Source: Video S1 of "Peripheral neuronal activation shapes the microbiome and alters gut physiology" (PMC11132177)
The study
The authors use a systemically injected virus, AAV-PHP.S, to put an activating designer receptor (DREADD hM3Dq) into ChAT-expressing or TH-expressing gut-associated neurons of mice, switch it on with the drug compound 21 (C21), and study the gut and its contents.

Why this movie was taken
It is a check of gene delivery and receptor function. Small intestine from a ChAT-Cre mouse given virus for Cre-dependent hM3Dq (tagged with mRuby2, hSYN1 promoter) and for the calcium sensor GCaMP6f (CAG promoter, not described as Cre-dependent, so green cells need not all carry hM3Dq). The tissue was cut open, pinned flat mucosa down in oxygenated Krebs-Henseleit solution, and viewed on an upright microscope; the methods give C21 at 10 nM. Single panel: green is taken to be GCaMP6f, brighter when calcium rises. The time of C21 addition, frame interval and scale are not given.

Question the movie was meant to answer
Does GCaMP6f fluorescence in the explant change when C21 is given, and if so in which cells and how?

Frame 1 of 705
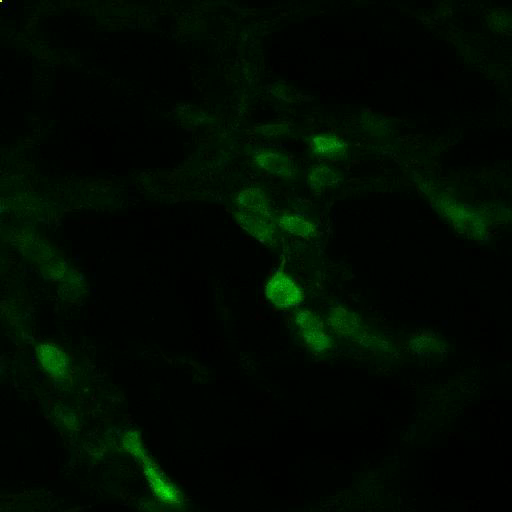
These cells are most likely neurons of the myenteric plexus, the nerve network between the two muscle layers of the gut wall, since the tissue lies mucosa down and is viewed from the muscle side. Their cell bodies cluster into ganglia along faint strands around dark, unlabelled tissue, as enteric ganglia do along their connecting tracts. One rounded neuron sends a thin process toward its neighbours, and several somata are dimmer in the middle, as expected when GCaMP6f stays largely out of the nucleus.

In the gut, cholinergic neurons excite muscle and other neurons, and local circuits can run without the brain. C21 should activate hM3Dq, which couples through Gq to phospholipase C and IP3, releasing calcium from the endoplasmic reticulum. Gq signalling can also depolarise neurons, so firing would add calcium entry through voltage-gated channels. Neurons without the receptor could respond secondarily, through synapses.

At this moment GCaMP6f is already visible at very different levels: a few somata and one elongated cell are bright, while many are faint. One frame cannot separate high calcium from heavy viral expression or better focus, so this is the reference against which each cell's change must be judged.

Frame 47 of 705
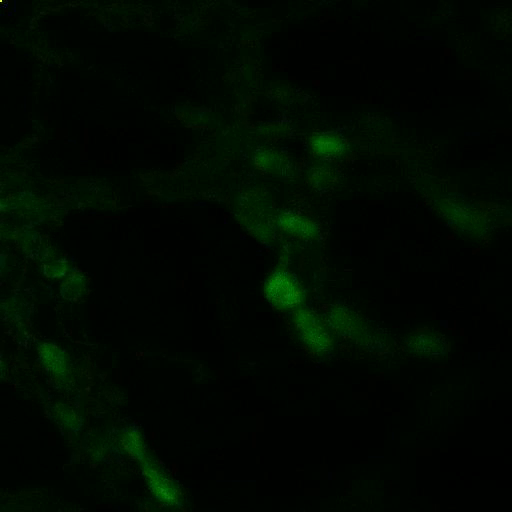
Two neurons of the central ganglion produce brief calcium rises here, each in its own pattern. A soma almost invisible at the start, tucked against the oval neuron above the rounded cell, nearly triples its signal within a few frames and is back near background by about frame 25, while the oval neuron barely changes. The neuron at the end of the ganglion's tail instead flares and fades about three times. Such rises fit bursts of action potentials opening voltage-gated calcium channels, with pumps then clearing the calcium. They also show that a dark soma can carry GCaMP6f and simply be at low calcium.

The rounded neuron brightens slightly, then loses more than half its signal while its outline is still sharp, and only partly recovers, so its calcium probably began somewhat raised. The larger soma of the left-hand ganglion also loses about 40% before anything blurs, probably another recovery.

The last few frames blur the central ganglion while left-hand somata stay crisp, as if muscle movement tilted the tissue. No ganglion-wide rise appears, and without the C21 time, spontaneous activity remains possible.

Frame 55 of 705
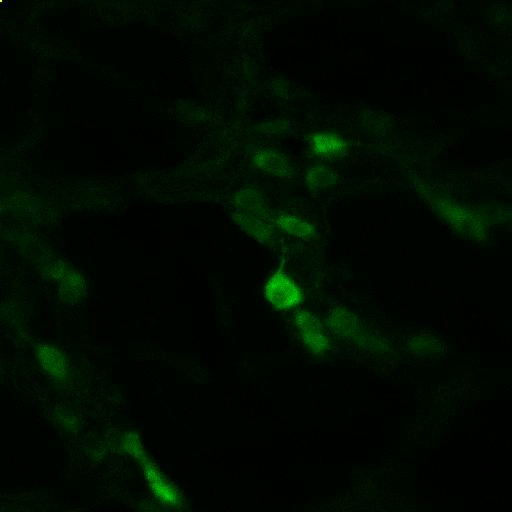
The rounded neuron takes on a real calcium load as the central ganglion comes back into focus. GCaMP6f in its soma overshoots the level it had before the blur by about half, whereas the oval neuron only returns to its earlier level. Sharper focus therefore explains the crisp edges, but not the rounded neuron's rise. Renewed firing with entry through voltage-gated channels would fit, as would store release; the return of focus probably reflects the gut wall shifting as its muscle moves. The bright ragged neuron at the top of the ganglion also ends somewhat above its earlier level, perhaps a small rise of its own.

The sharper view supports nuclear exclusion of GCaMP6f, since several somata now show a darker centre. It also shows differences in neuron shape: the ragged neuron sends a fine process toward the adjoining tract, probably an axon. In other work, short, broad dendrites with one axon typify Dogiel type I neurons, often motor neurons or interneurons, but this view cannot settle its class.

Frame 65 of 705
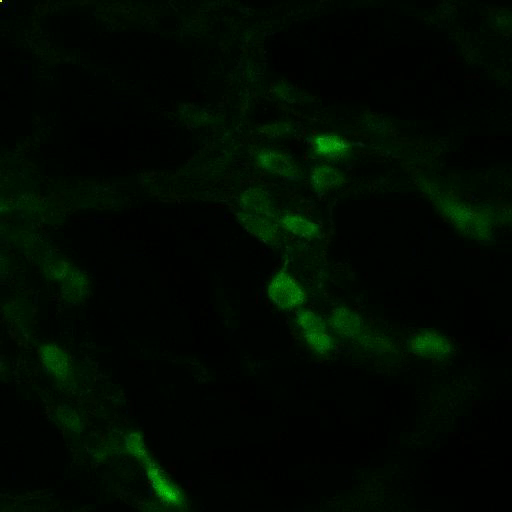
Two neurons in the central ganglion change calcium in opposite directions, so the cells are acting individually rather than as one block. The neuron at the far end of the ganglion's tail stays faint for most of the interval, then nearly doubles its signal at the very end, while the somata between it and the rounded neuron hardly change. An abrupt rise in one cell fits a calcium transient, like its earlier flares, probably from firing that opens voltage-gated channels. Release from the endoplasmic reticulum through Gq and IP3 is also possible, and the rise alone cannot tell these apart.

The rounded neuron dims by about 40%, although its outline and process remain visible and the oval neuron stays level. Pumps and exchangers are probably clearing the load it took on as the ganglion refocused, so that rise was a short transient. Nothing here shows that one neuron drives the other, or that C21 has arrived.

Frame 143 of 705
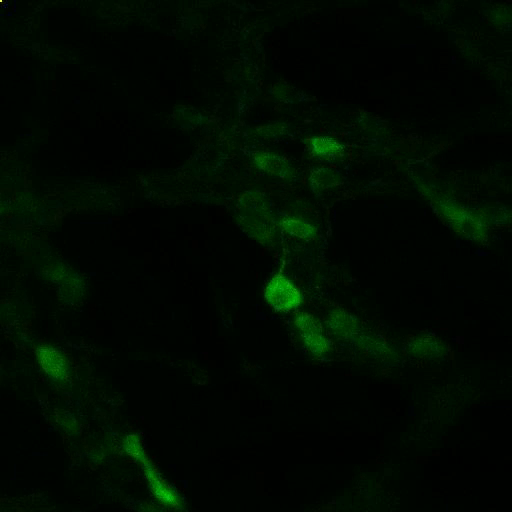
The rounded neuron's calcium now rises in fluctuating waves while several other neurons fire repeatedly. GCaMP6f in the rounded soma climbs unevenly, jumps to about twice its starting level near frame 125, then loses roughly a third of that by the end. The oval neuron stays level, so focus cannot explain this. The waves suggest repeated calcium loads, perhaps bursts of firing that admit calcium faster than pumps clear it; oscillating IP3-driven release is an alternative. Its process brightens with the soma, so calcium probably rises there too.

The tail's end neuron does not settle: it stays raised at first, dips, and keeps producing smaller flares. A soma at the upper end of the left-hand ganglion flares about every ten frames, and the ring-like soma beneath the bright ragged neuron rises and falls. The tucked soma, the small left-hand soma and the topmost soma each show one weak, separate rise. Ongoing transients like these are known in cholinergic neurons of mouse colon without any drug, where they come largely from fast synaptic input [PMC8365335], so this activity cannot be assigned to C21.

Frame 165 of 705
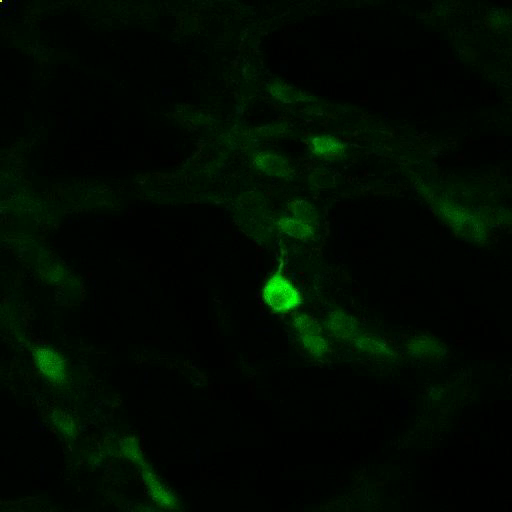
The central ganglion begins to change its pattern of activity: some neurons load calcium while others fall quiet. GCaMP6f in the rounded soma holds roughly level for about the first two thirds, then climbs steeply above its earlier peak. Its cytoplasm and process brighten, while the oval neuron and the two adjacent tail somata stay level or dim slightly. That step fits renewed firing, with calcium entering faster than pumps remove it; Gq-driven store release could add to it.

The tucked soma doubles its signal from midway, and the spindle-shaped tail soma, the topmost soma and the small left-hand soma brighten late on. Over the same frames the ring-like soma, the paired somata on the other side of the oval neuron and the repeatedly flaring upper left-hand soma dim by a quarter to a third or more and lose their fluctuations. The oval and ragged neurons stay sharp and steady, so focus does not readily explain either group. A shared change in synaptic drive is plausible, perhaps exciting one set and withdrawing input from the other. C21 could start such a change, but its timing is unknown.

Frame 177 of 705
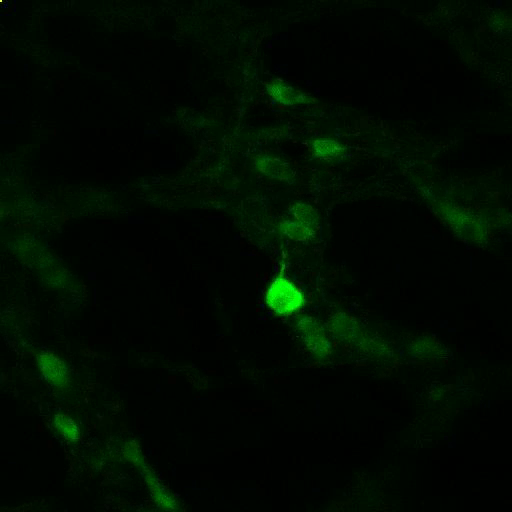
Recruitment spreads: the rounded neuron is still accumulating calcium while neurons in both ganglia join in. GCaMP6f in the rounded soma climbs in small steps to its highest level so far, and the pale nucleus partly fills in. Calcium may be spreading into the nucleus and reaching the little sensor there, though glare from the bright cytoplasm could do the same. Sustained firing, Gq-driven store release, or both could keep entry ahead of clearance.

The spindle-shaped tail soma flares abruptly, doubling its signal, then fades within a few frames while the cells around it stay level. That fits a short burst of spikes, with calcium quickly pumped out. The small left-hand soma more than doubles its signal, while its larger neighbour falls slightly, and the topmost and tucked somata brighten too.

The ring-like soma and the paired somata meanwhile settle at a low, quiet level, and the oval and ragged neurons stay steady. Focus therefore cannot account for the recruitment. The rises begin within about twenty frames of each other, which suggests a common drive, synaptic or through Gq. Whether C21 supplies it is not shown.

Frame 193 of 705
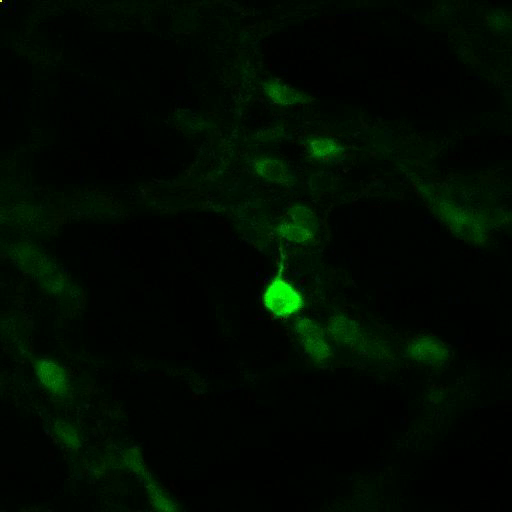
The rounded neuron now holds its calcium high, and the topmost and tucked somata stay raised with it. GCaMP6f in the rounded cytoplasm reaches the display limit over more of the soma, so further rises could be hidden. Calcium entry or store release is probably keeping pace with clearance. Its nucleus dips and brightens again with the cytoplasm, so nuclear calcium and glare still cannot be separated.

The small soma in the left-hand ganglion loses more than half its signal while the larger soma beside it dims only modestly, which fits calcium being pumped out after a single transient. The tucked soma drops early, then recovers to well above its resting level, so it is being driven more than once.

The neuron at the end of the tail brightens abruptly at the close, with its neighbours nearly level, another in its long series of flares. Because it flared this way from the start of the movie, its activity alone cannot show a C21 effect. The ring-like soma and the paired somata remain dark and quiet.

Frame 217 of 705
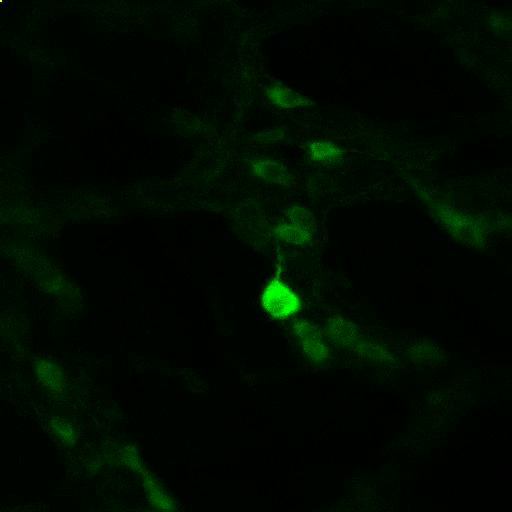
Several neurons keep their calcium high together, while others clear theirs. The rounded neuron's cytoplasm remains near the display limit, and the topmost and tucked somata also stay well above rest, which fits continuing entry or store release in all three. The rounded neuron's process dims slightly, perhaps an early sign that its calcium is easing below the display limit.

The neuron at the end of the tail drops quickly, partly recovers with a smaller second burst, then fades until its soma is hardly visible. The larger left-hand soma brightens briefly and then loses nearly half its signal, while the small soma below it produces two weak rises. Opposite changes in adjacent cells favour real calcium changes over focus, and pumps and exchangers are probably winning in the larger one.

At the very end, the spindle-shaped tail soma begins to brighten while its neighbours stay level. The ring-like soma and the paired somata stay dark, so the ganglion is split between active and quiet cells, not responding as a whole. C21 recruitment remains unproven.

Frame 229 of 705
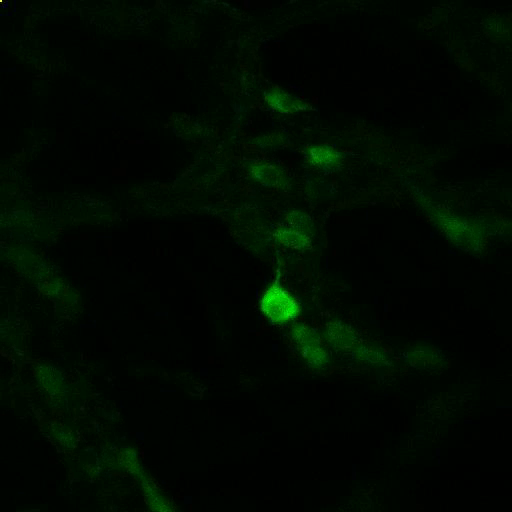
The rounded neuron is starting to clear its calcium after a long plateau. GCaMP6f in its cytoplasm declines gradually by about a fifth, with no sudden drop, and ends below the display limit but still far above its neighbours. The process dims too, while the oval neuron and nearest tail somata remain nearly level, so a focus change is unlikely to explain the loss.

Calcium entry or store release has probably slackened, letting pumps and exchangers gain ground. The fall could have begun earlier, hidden while the signal was at the display limit. It is slower than the flashes in the tail cells, which suggests that input is tapering or that a large calcium load is being cleared.

The spindle-shaped tail soma meanwhile produces a double transient, with two peaks close together and about a third above its starting level, before it falls back. Two bursts of spikes in quick succession would fit. In the left-hand ganglion both somata dim, the small one more, so its transient is probably ending. The tucked and topmost somata stay raised, so the shared active state continues in part.

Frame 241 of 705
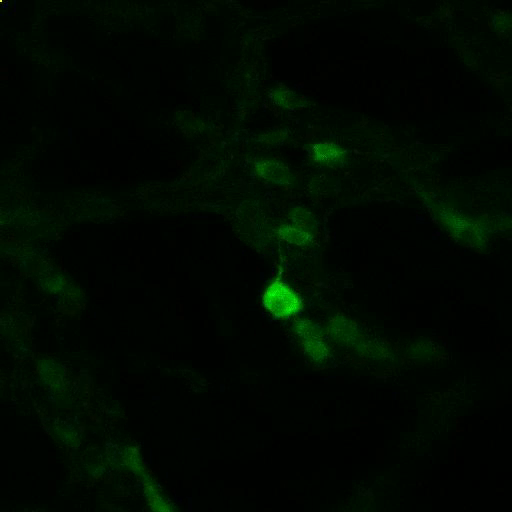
The rounded neuron keeps its calcium well above that of its neighbours, and the clearance I described last time has nearly stalled. GCaMP6f in its cytoplasm dips, partly rebounds and ends only slightly dimmer, while the process remains visible. Pumps and exchangers are probably still facing some calcium entry or store release, because an unopposed fall should have carried the signal further toward baseline.

The topmost soma loses about 40% of its signal over the interval, while the bright ragged neuron near it and the oval neuron stay nearly level. That is most simply recovery from its long rise. The spindle-shaped tail soma finishes its transient early, and the end neuron, which flared so often before, stays faint and quiet.

The ring-like soma and the paired somata remain dark, as they have since the rounded neuron's steep climb. The ganglion is therefore still divided: a few cells hold raised calcium while several others lack their earlier fluctuations. This could reflect altered synaptic drive, but nothing marks C21 as its cause.

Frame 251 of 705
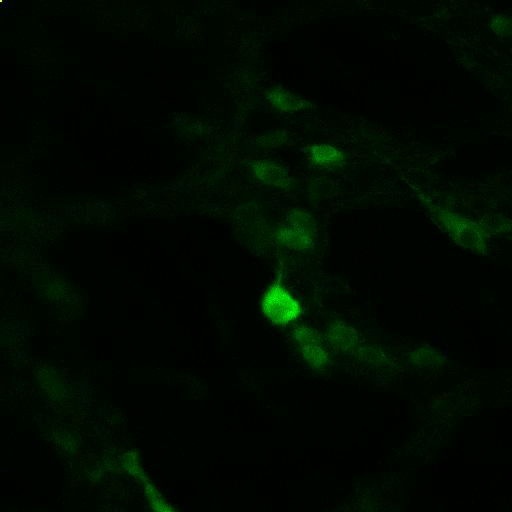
No neuron shows a clear new calcium event here; the gut wall probably shifts with its muscle, tilting the plexus through the focal plane. The adjoining tract and the far end of the ganglion's tail sharpen, while the oval neuron, the rounded neuron's process and the left-hand ganglion blur. The tail's end neuron brightens midway and then dims slightly, but it gains a crisp outline at the same time, so another small transient is only possible.

The rounded neuron keeps its calcium high and ends slightly brighter, so its clearance has not resumed. A modest new load is possible, but its nucleus looks filled in as its process softens, which fits a plane through more cytoplasm.

The elongated tract cell now shows a dark nucleus and a fine process running toward the ganglion. It may be a neuron, though CAG could also drive GCaMP6f in glia. The topmost soma fluctuates and regains a little of its signal, beginning before the tilt, so it probably still receives some drive. The tucked soma also stays raised, with a brief rise while the oval neuron beside it blurs.

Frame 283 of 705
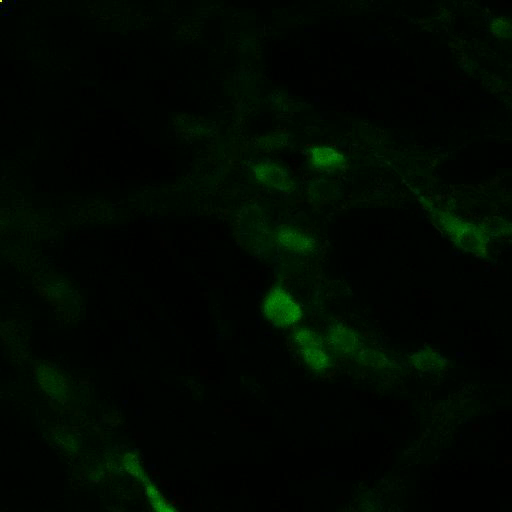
Three neurons now lose calcium while their neighbours hold nearly steady, and they do so close together in time. In the rounded neuron, the stalled decline resumes: GCaMP6f in the soma falls gradually through most of the interval, and its process fades too, ending near half its starting level but still above most neighbours. Its firing or store release has probably tapered, letting pumps and exchangers take over. If C21 was driving it, receptor desensitisation is another possibility.

The soma tucked against the oval neuron fades away over the first two thirds, while the oval neuron stays visible and loses much less. The topmost soma briefly brightens midway, then drops quickly and almost vanishes, perhaps after a last small burst. The ragged neuron and the tract cell remain nearly level, which argues against general bleaching or focus loss.

All three pass the midpoint of their fall within a few frames of one another, and their rises had also begun close together. A shared drive that has now been withdrawn would explain both. The ring-like soma and the paired somata do not brighten in exchange, so the quiet group has not yet recovered.

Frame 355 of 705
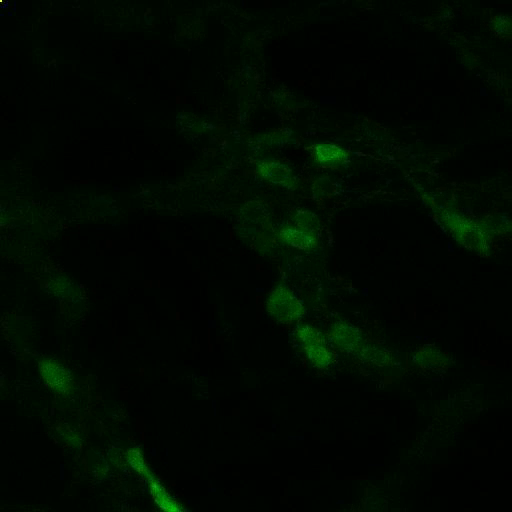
The rounded neuron is approaching the end of its long calcium episode, but not smoothly. GCaMP6f in its soma falls over the first third, then the whole central ganglion blurs for about fifteen frames and sharpens again. When it returns, the rounded soma first looks brighter simply because it is sharp, but it keeps rising for several frames while the oval neuron and the nearest tail soma stay level, so a small new calcium load is likely. It then drops to its lowest level of the interval, leaving a dim rim around a darker nucleus. A short burst of firing or another store release could have interrupted clearance.

In the refocused view the ring-like soma and the paired somata are crisp in outline yet still dim, so their low signal is low calcium, not poor focus.

At the very end, the tucked soma abruptly reappears, more than doubling its signal, while the oval neuron hardly changes. This cell can still respond after its long raised phase, which argues against lasting receptor desensitisation there. The larger left-hand soma also brightens in the second half, although it sharpens too, so focus may contribute. Recurring rises could be spontaneous, synaptic or C21-driven.

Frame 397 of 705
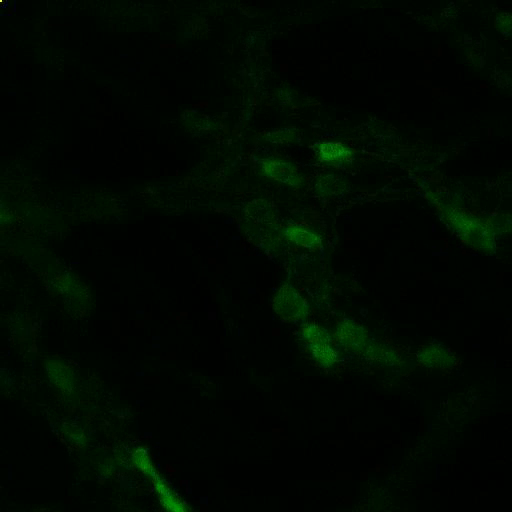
Brief calcium transients now dominate the central ganglion, while the rounded neuron settles near its low level. The soma tucked against the oval neuron loses its latest rise within about ten frames, and the oval neuron stays bright beside it, so this was a short flash, unlike that cell's long raised phase. The spindle-shaped tail soma then flares alone, about doubling its signal, and fades over roughly ten frames, repeating its earlier events. Both fit short bursts of spikes, with calcium entering through voltage-gated channels and soon being pumped out.

After the spindle cell's flare, the neuron at the end of the tail brightens, falls back and brightens again, so it is resuming its repeated flares after a quieter period. The order would allow a synaptic link, but a cell that flares this often will follow a neighbour by chance.

The rounded neuron dims only slightly further and stops fluctuating, so its clearance is probably nearly complete. The larger left-hand soma loses much of its signal early, perhaps recovering from its recent rise, though its edge also softens. None of this activity is shared widely enough to mark a C21 response.

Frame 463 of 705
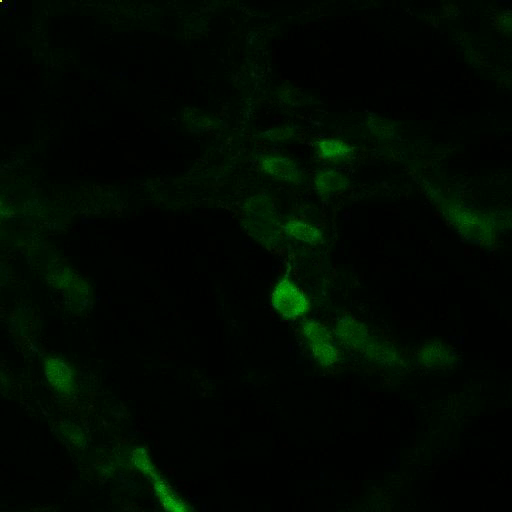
The rounded neuron starts a second large calcium episode, so its long decline was recovery, not exhaustion or loss of sensor. GCaMP6f in its soma stays low for over half the interval, edges up, then jumps to more than twice its resting level and ends just below its peak. The cytoplasm brightens around a still darker nucleus, and the start of the process brightens too, while the adjacent tail somata and the oval neuron stay level. That makes focus an unlikely main cause. A slow start followed by a jump resembles its first episode, as if depolarisation or IP3 builds until sustained firing or store release begins.

Neurons that had been quiet are also waking. The ring-like soma climbs through the interval and begins to fluctuate again, the paired somata brighten modestly, and the tail's end neuron returns to larger flares. The ragged and oval neurons do not change, so this is probably returning calcium activity, perhaps renewed synaptic input. The larger left-hand soma brightens over the second half, partly as it sharpens. The topmost soma flashes weakly midway and fades. Recurrence could be intrinsic or synaptic, and does not by itself show a C21 effect.

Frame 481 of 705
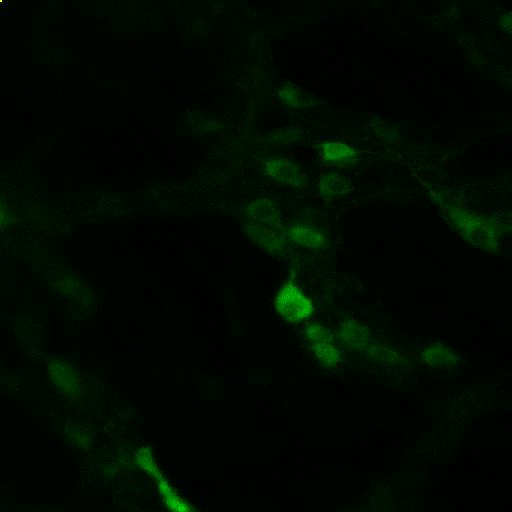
The rounded neuron sustains its second calcium episode while several neighbours become active at nearly the same time. GCaMP6f in its cytoplasm stays high after the jump, dips early on and ends about as bright or a little brighter, around a dark, off-centre nucleus. Continued firing or store release is probably matching clearance, as in its first plateau.

Midway, the soma tucked against the oval neuron, the ring-like soma and the neuron at the end of the tail brighten together, and the topmost soma follows. The tucked and ring-like somata then fade while the end neuron and topmost soma remain raised. Common synaptic input or spreading Gq drive could explain this, and the tucked and topmost somata also rose with the rounded neuron in its first episode. However, the tract cell's nucleus and fine process sharpen in the same period while the left-hand ganglion softens, so tilting tissue contributes. The quick fade of the tucked soma in the new plane favours a real transient there. The larger left-hand soma dims, but its blurring prevents a clear reading of calcium recovery.

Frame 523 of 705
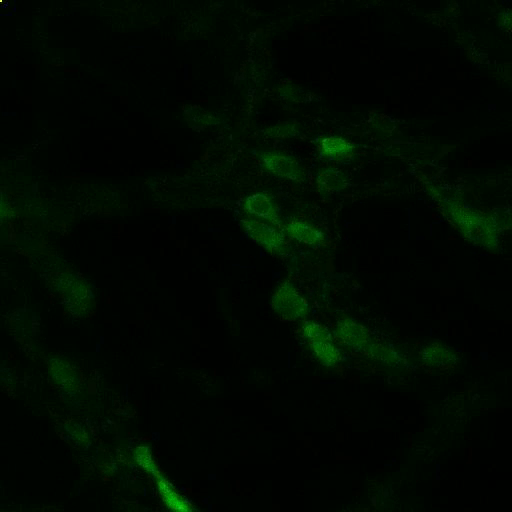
The rounded neuron ends its second calcium episode faster than its first. GCaMP6f in its soma falls steeply over a little more than half the interval and then flattens, while the two adjacent tail somata stay level or brighten slightly, so real calcium loss must explain most of the drop. Firing or store release probably stopped more abruptly this time, leaving pumps and exchangers less to oppose.

The neurons that had been quiet now resume activity. The paired somata beside the oval neuron brighten gradually, then step up by about a third between neighbouring frames, just as a soma along the adjoining tract flashes. The oval neuron stays level, so this is calcium entry, and the shared step suggests common synaptic input. The pair stays bright while the tract soma fades. Soon afterwards the upper left-hand soma, nearly silent since the rounded neuron's first steep climb, starts flaring again.

The end neuron of the tail flares three times, as expected from repeated short bursts, and the spindle-shaped soma beside it rises weakly with the last. One coincidence with so active a cell says little about a connection between them.

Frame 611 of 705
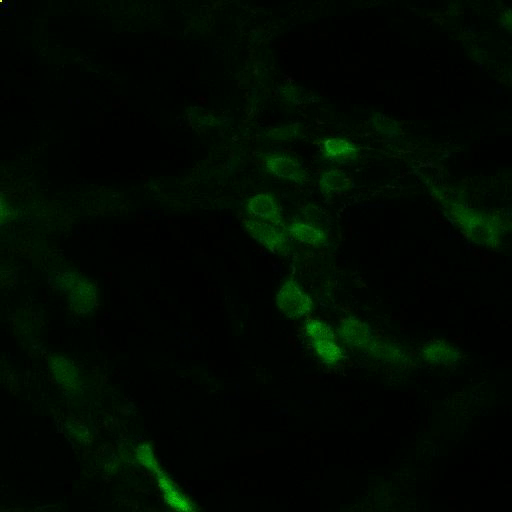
The two tail somata beside the rounded neuron, level until now, enter a strong and growing calcium rise. The nearer one starts creeping up early, climbs steeply with the rounded neuron and peaks just after it, about 60% above its starting level. The farther one rises later, reaching about 50% above. Both partly dim but end well raised, while the oval and ragged neurons do not change, so focus cannot explain this. Firing that outpaces calcium clearance is likely. Synaptic drive from the rounded neuron is possible, but the nearer soma began to rise first, so a shared input fits at least as well.

The rounded neuron itself has another calcium episode, smaller than its last two. GCaMP6f in its soma stays low for about the first third, jumps near the middle, then falls with a small second bump, ending little above its starting level. A briefer burst or smaller store release would fit.

The tail's end neuron and the larger left-hand soma brighten near the same peak. The topmost soma gives two brief rises, and the ring-like and upper left-hand somata keep fluctuating. Activity is now spread over more cells, but is still not separable from spontaneous activity.

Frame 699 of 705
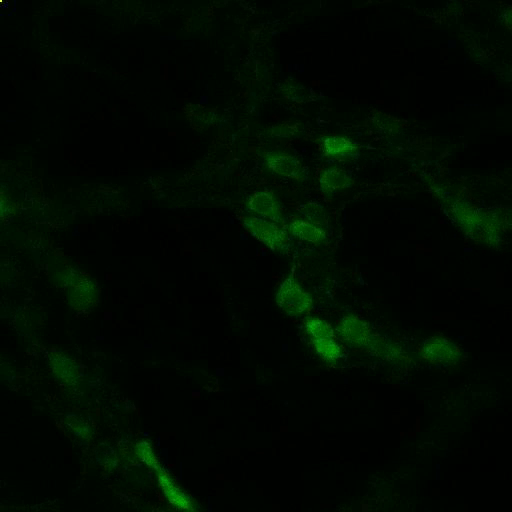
The tail of the central ganglion becomes its most active part. The two somata beside the rounded neuron stay high and fire together: they peak jointly near frames 633, 665 and 687, up to almost twice the level they held for most of the movie. A third tail soma, steady until now, joins them and rises by about half. The oval and ragged neurons stay level, so this is calcium, not focus. Repeated joint peaks in the three cells suggest shared synaptic input, or one driving the others, though some light may spill between the two that touch. Repeated bursts seem to add calcium before it is cleared.

The tucked soma flashes twice, each time jumping to three or four times its resting level and fading within about fifteen frames. The first flash precedes a flare in the end neuron by a frame or so, but the second has no such partner at its start. The end neuron flares so often that occasional matches are expected, so the evidence for a link is weak. The spindle-shaped soma also flares once.

The rounded neuron stays low with minor ripples. Without the C21 time, the movie cannot separate drug-driven from spontaneous activity.

